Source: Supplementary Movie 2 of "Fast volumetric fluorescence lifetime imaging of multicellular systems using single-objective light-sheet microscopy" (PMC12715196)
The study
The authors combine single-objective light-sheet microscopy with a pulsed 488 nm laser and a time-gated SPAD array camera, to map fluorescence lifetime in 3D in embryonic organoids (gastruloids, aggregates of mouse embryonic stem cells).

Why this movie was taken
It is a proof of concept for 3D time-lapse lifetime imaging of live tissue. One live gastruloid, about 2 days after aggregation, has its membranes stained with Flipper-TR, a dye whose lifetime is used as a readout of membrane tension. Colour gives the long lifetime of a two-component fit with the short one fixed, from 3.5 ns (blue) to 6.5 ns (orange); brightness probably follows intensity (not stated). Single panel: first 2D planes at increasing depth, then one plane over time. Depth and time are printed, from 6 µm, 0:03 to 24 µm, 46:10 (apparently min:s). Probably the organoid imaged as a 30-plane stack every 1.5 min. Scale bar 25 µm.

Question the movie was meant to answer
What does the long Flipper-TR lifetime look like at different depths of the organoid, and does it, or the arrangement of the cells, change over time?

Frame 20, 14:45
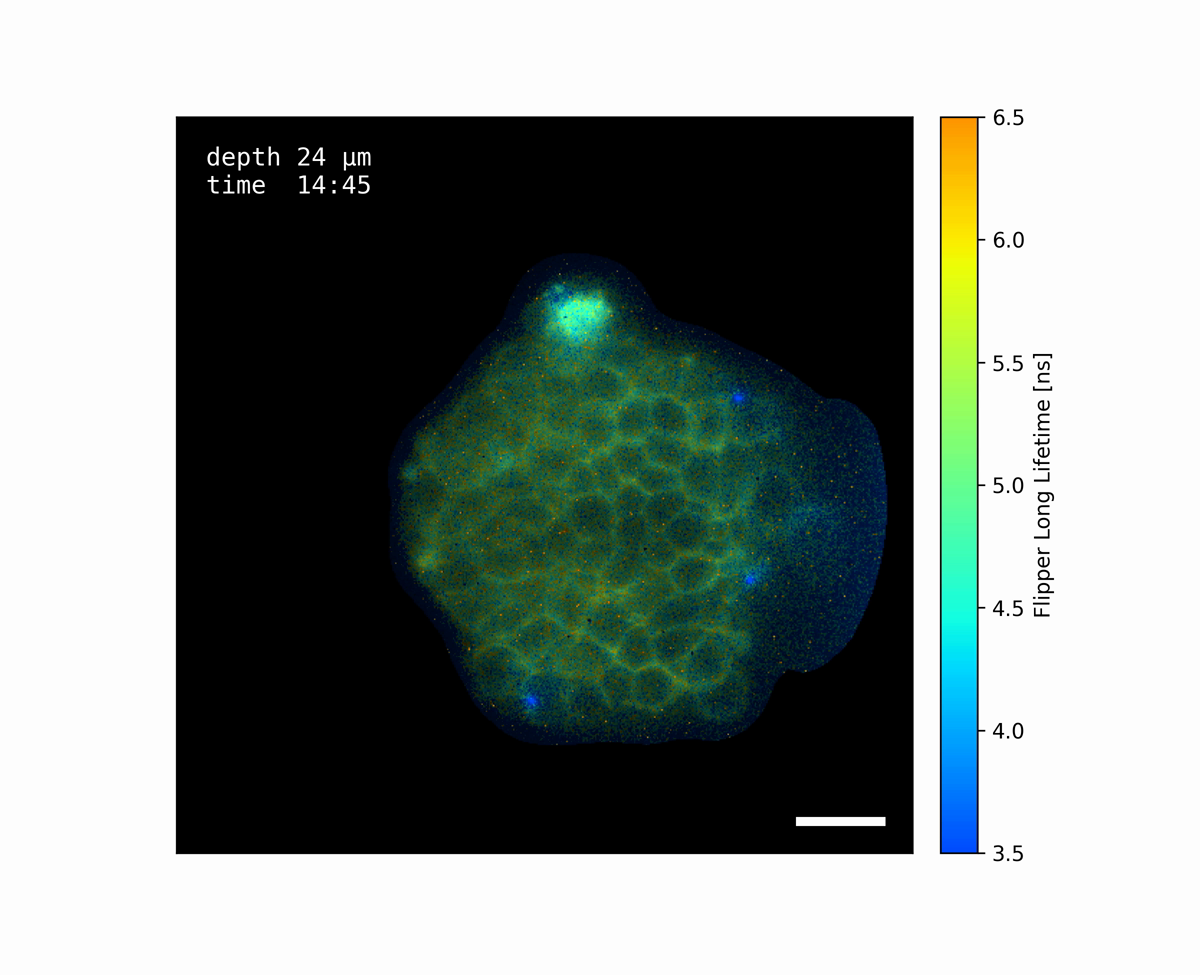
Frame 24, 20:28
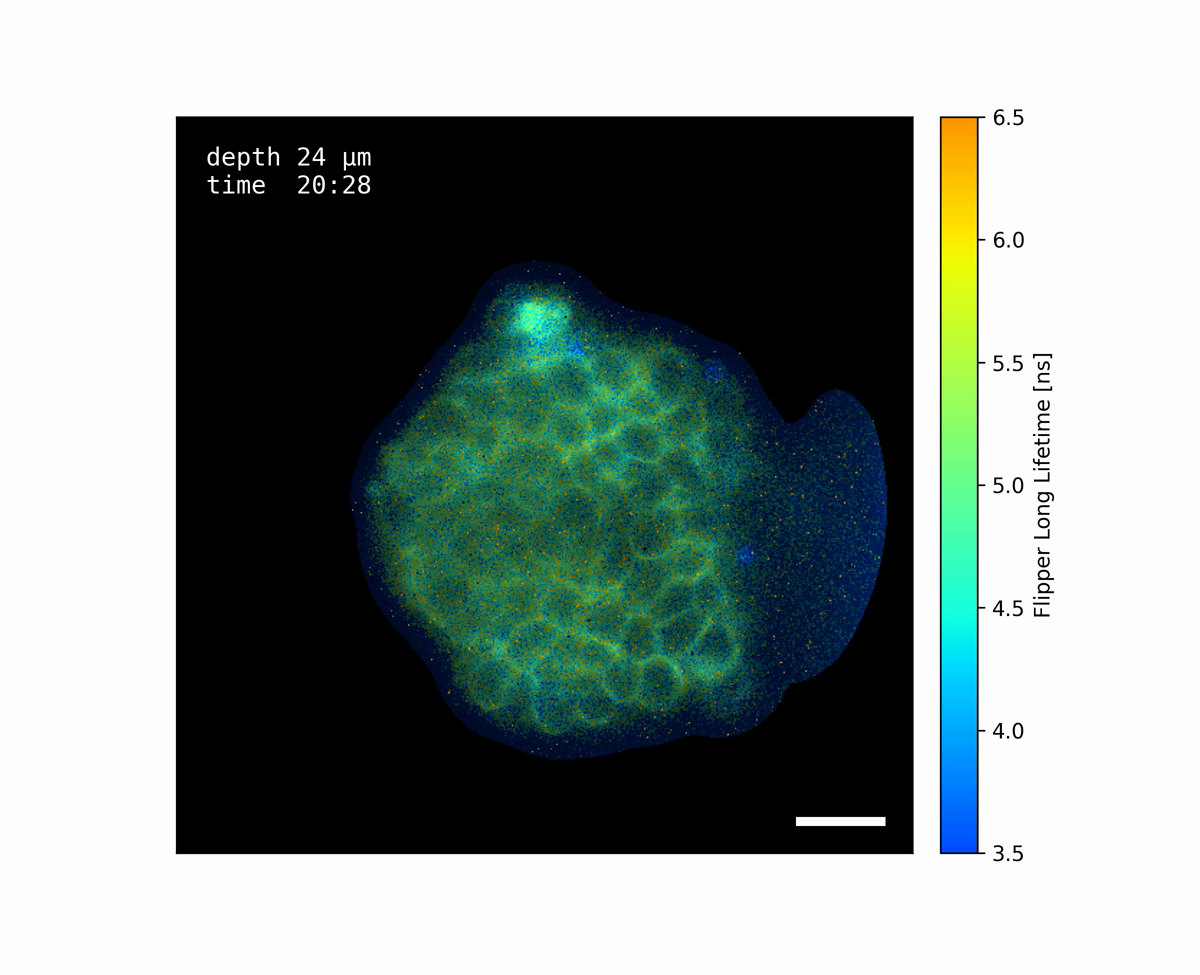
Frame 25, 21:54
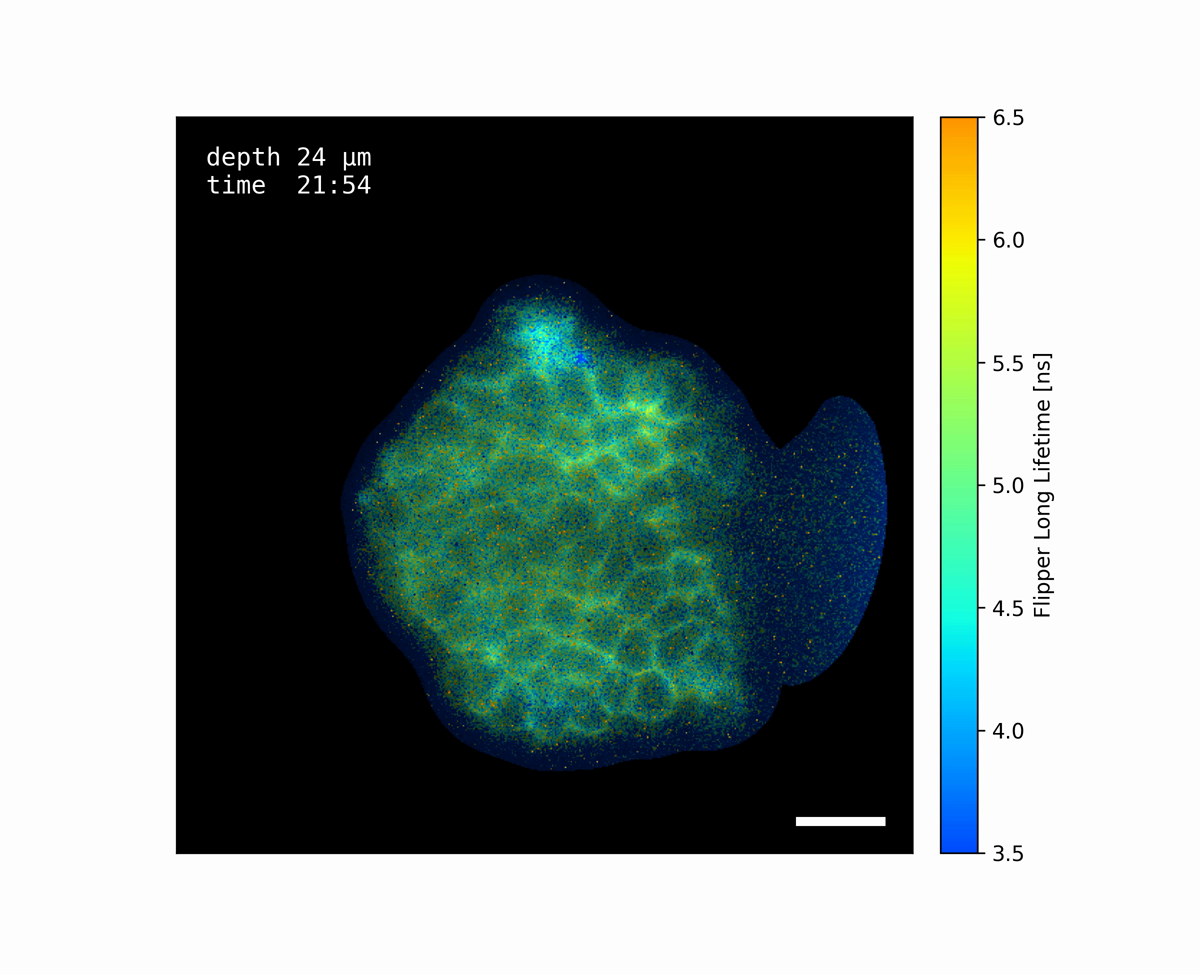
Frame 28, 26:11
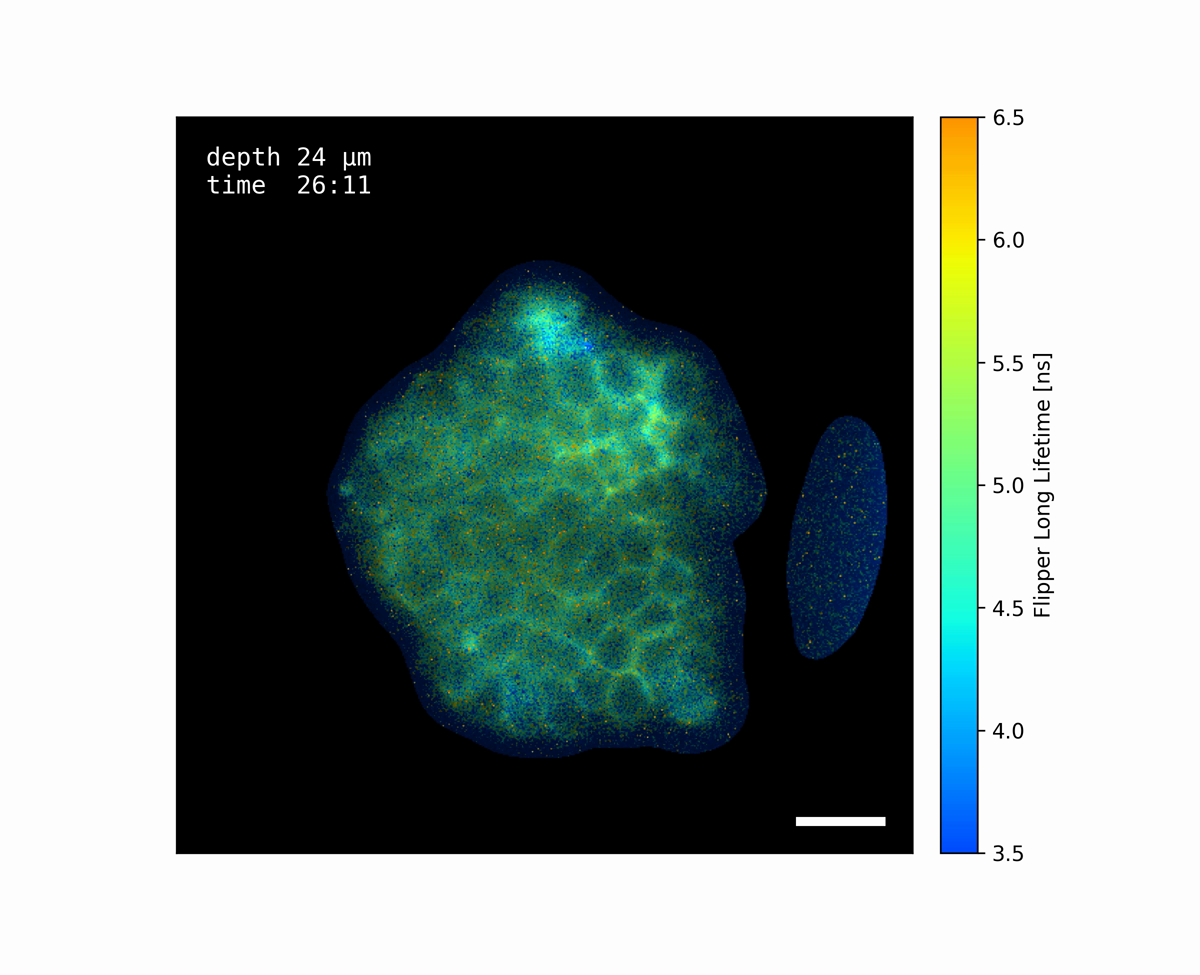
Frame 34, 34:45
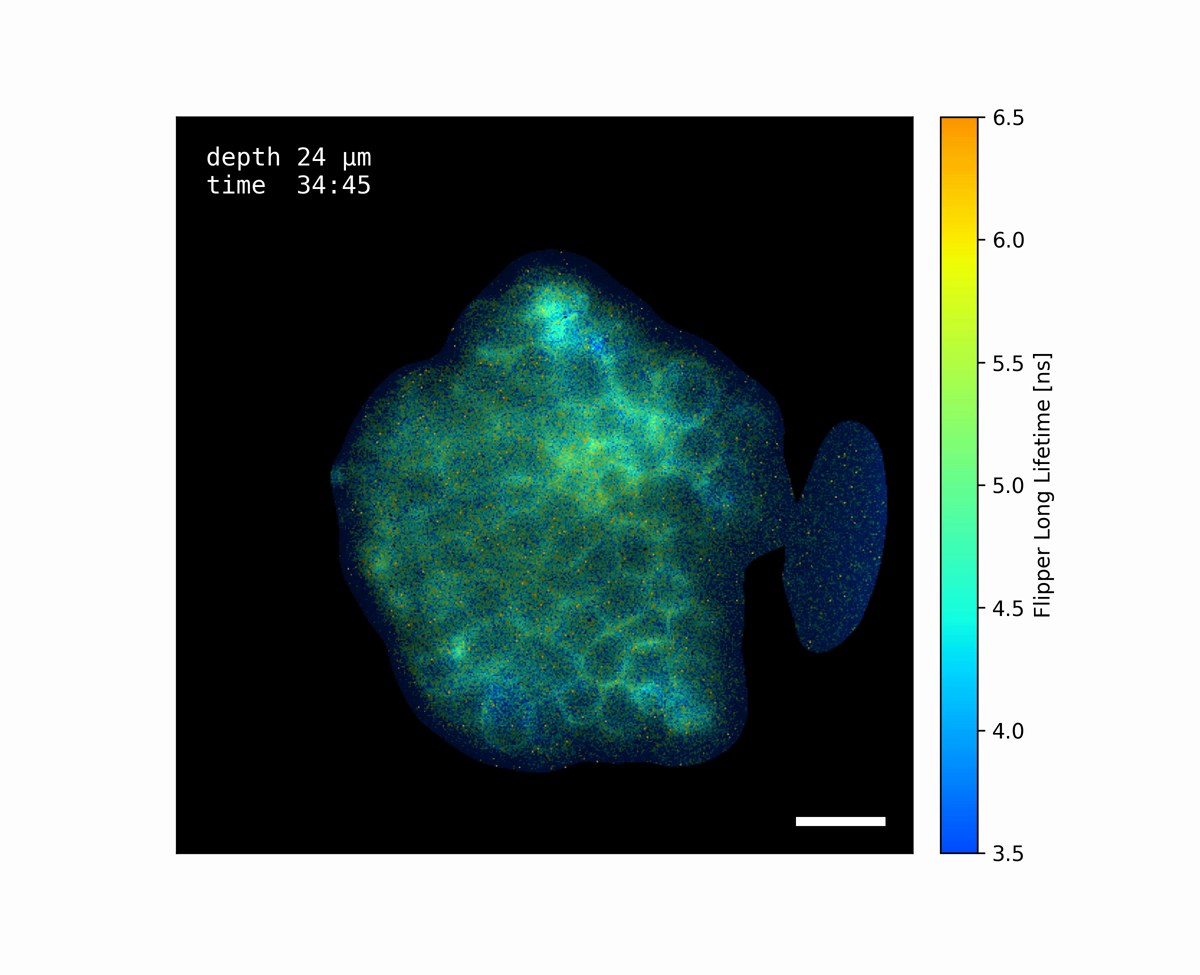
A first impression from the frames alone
Contact lifetime holds for several minutes, then falls by about 0.5 ns and levels off as the tissue spreads. Seen (notes): the contact median stays near 5.2 ns until about 8 min, falls through about 4.9 ns at 26 min to just under 4.7 ns near 40 min, then flattens. Over much the same time contact spacing grows by about 10%. Established: tighter membrane packing lengthens Flipper-TR lifetime, so simple swelling that raises tension predicts a rise, not a fall. Inference: cortical tension and adhesion may relax so the aggregate loosens outward, or lipid composition, internalised dye or loss of photons may shift the fit. The movement in depth does not explain it, because cells matching the first 20 µm plane later read lower.

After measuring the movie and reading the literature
Imaging light probably shortens the membrane-tension dye's lifetime
In the one mouse stem-cell aggregate filmed, the membrane dye's readout stays flat for about eight minutes and then falls by about half a nanosecond; the source paper plots this fall in 2 of 2 aggregates and it ran faster in the one lit more strongly, so the imaging light, rather than the tissue relaxing, is the likely cause.

The deciding tests are missing: no fixed, unlit or sparsely lit organoid exists in the paper, and raw decays are not available here. What follows is one movie plus the paper's plots.

The fall is real in this movie. With colour decoded by the movie's own scale, the median long lifetime at contacts holds at 5.14-5.17 ns until about 8 min, then drops through 4.88 ns at 19 min to about 4.6 ns near 40 min and flattens. Five of five regions end lower, the right side earlier than the left, and the interior falls too, so it is tissue-wide and not confined to contacts.

The tissue drifts through the plane. Late frames look most like the starting planes at 18-20 µm, though the match is coarse. Those planes read 5.13-5.14 ns at the start, so the matched fall is still 0.50-0.56 ns. Two results go the other way: the shallowest starting planes read 4.66-4.99 ns, and the dimmest display bin does not fall. Cell spacing grows by up to 9%, but it also varies with depth, so spreading is only partly confirmed.

The relaxation reading is not supported. Figure 4c plots this same fall for this organoid and for a second, lit with 120 instead of 30 µW, where it is about 2.8 times faster. The authors attribute it to photosensitisation of Flipper-TR or phototoxicity and say that they cannot separate these. Two of two tracked cells show it; their counts recover late while lifetime stays low, which speaks against photon loss.

I added one check. Half of the fall takes 19.3 and 6.9 min, but about 1010 and 1100 µJ per plane; the dose ratio is 0.92, range 0.77-1.10 with assumed reading errors. The knee aligns too, but onset (1.74) and intensity minimum (0.74) do not, so 2 of 4 landmarks fit. With one organoid per power, differences between organoids are not excluded.

Mechanism is untested. Elsewhere repeated scanning raised Flipper-TR lifetime slightly, the opposite sign, and in vesicles a different probe shows stiffening or loosening depending on the oxidation chemistry.

Verdict: observation confirmed, relaxation not supported, and already reported, with a light-driven explanation, by the source paper. Its use is as a caution for long Flipper-TR movies; interest is low.

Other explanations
1. Spontaneous loss of tension or adhesion, tissue loosening outward: about 0.07. FOR: spacing grows by up to 9% over the same period. AGAINST: the fall is about 2.8 times faster in the 1 organoid with more power; spacing growth may be partly drift or itself a light response. One organoid per power, so organoid differences are not excluded.
2. Photon loss or background biasing the fit: about 0.05 as main cause. FOR: membrane counts drop by roughly 30% by 25-30 min (Fig. 4c), and interior pixels fall too. AGAINST: in 2 of 2 tracked cells counts rise again after about 30-35 min while lifetime stays near 4.5-4.65 ns (Fig. 4e); sum fits of about 90,000 photons per cell still show the fall (Fig. S12); dark counts are subtracted and pile-up corrected. Photon matching and a refit could not be done.
3. Depth drift: about 0.03. Drift is real, about 4-6 µm by coarse match, but planes matched at the start read 5.13-5.14 ns, and all plotted depths fall.
4. Internalised dye in less ordered membrane: about 0.15 as a contributor. Interior falls alongside the contacts, but blur mixes them; untested.
5. Plasma-membrane tension lowered by photodamage versus oxidised lipids: not separable here, as the authors say.

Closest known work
Nearest: PMC12715196, the source (opened): same organoid, same fall and timing, with a power comparison. Left as new: only my dose re-reading (2 organoids, 2 of 4 landmarks), the drift check and the spacing measure.
PMC12922593, Flipper dendrimers (opened): names phototoxicity as the main weakness of the original flippers in long imaging, citing Torra et al. 2024; HK cells change area, but lifetime rises by 0.02 ns where here it falls by 0.5 ns.
PMC12657936 (opened): mammalian Flipper-TR time-lapses held to one frame per 10 min to avoid phototoxicity; no such fall in the passages read.
PMC5096028 (opened): a different lifetime probe in model vesicles; Type II (singlet oxygen) oxidation raises viscosity, Type I lowers it; no cells.
Torra et al. 2024 was not found in three searches and was not read.

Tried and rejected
Movie 1 as a control: no time axis. First contact mask over the whole outline: pulled down by the clump, rim and out-of-focus ellipse; replaced by the eroded core. First pixel scale: wrong object taken for the scale bar; corrected from the 89 px bar, relative change unaffected. Outline area as spreading: follows display scaling. Depth drift as the cause: drift is present but too small. My earlier wording that drift was only 'a few micrometres' had not been tested; it now rests on a check, a coarse match. Display brightness as the cause: 3 of 4 bins fall, the dimmest does not. Could not be run: refit of raw decays, photon matching, volume registration, fixed or sparsely lit control.

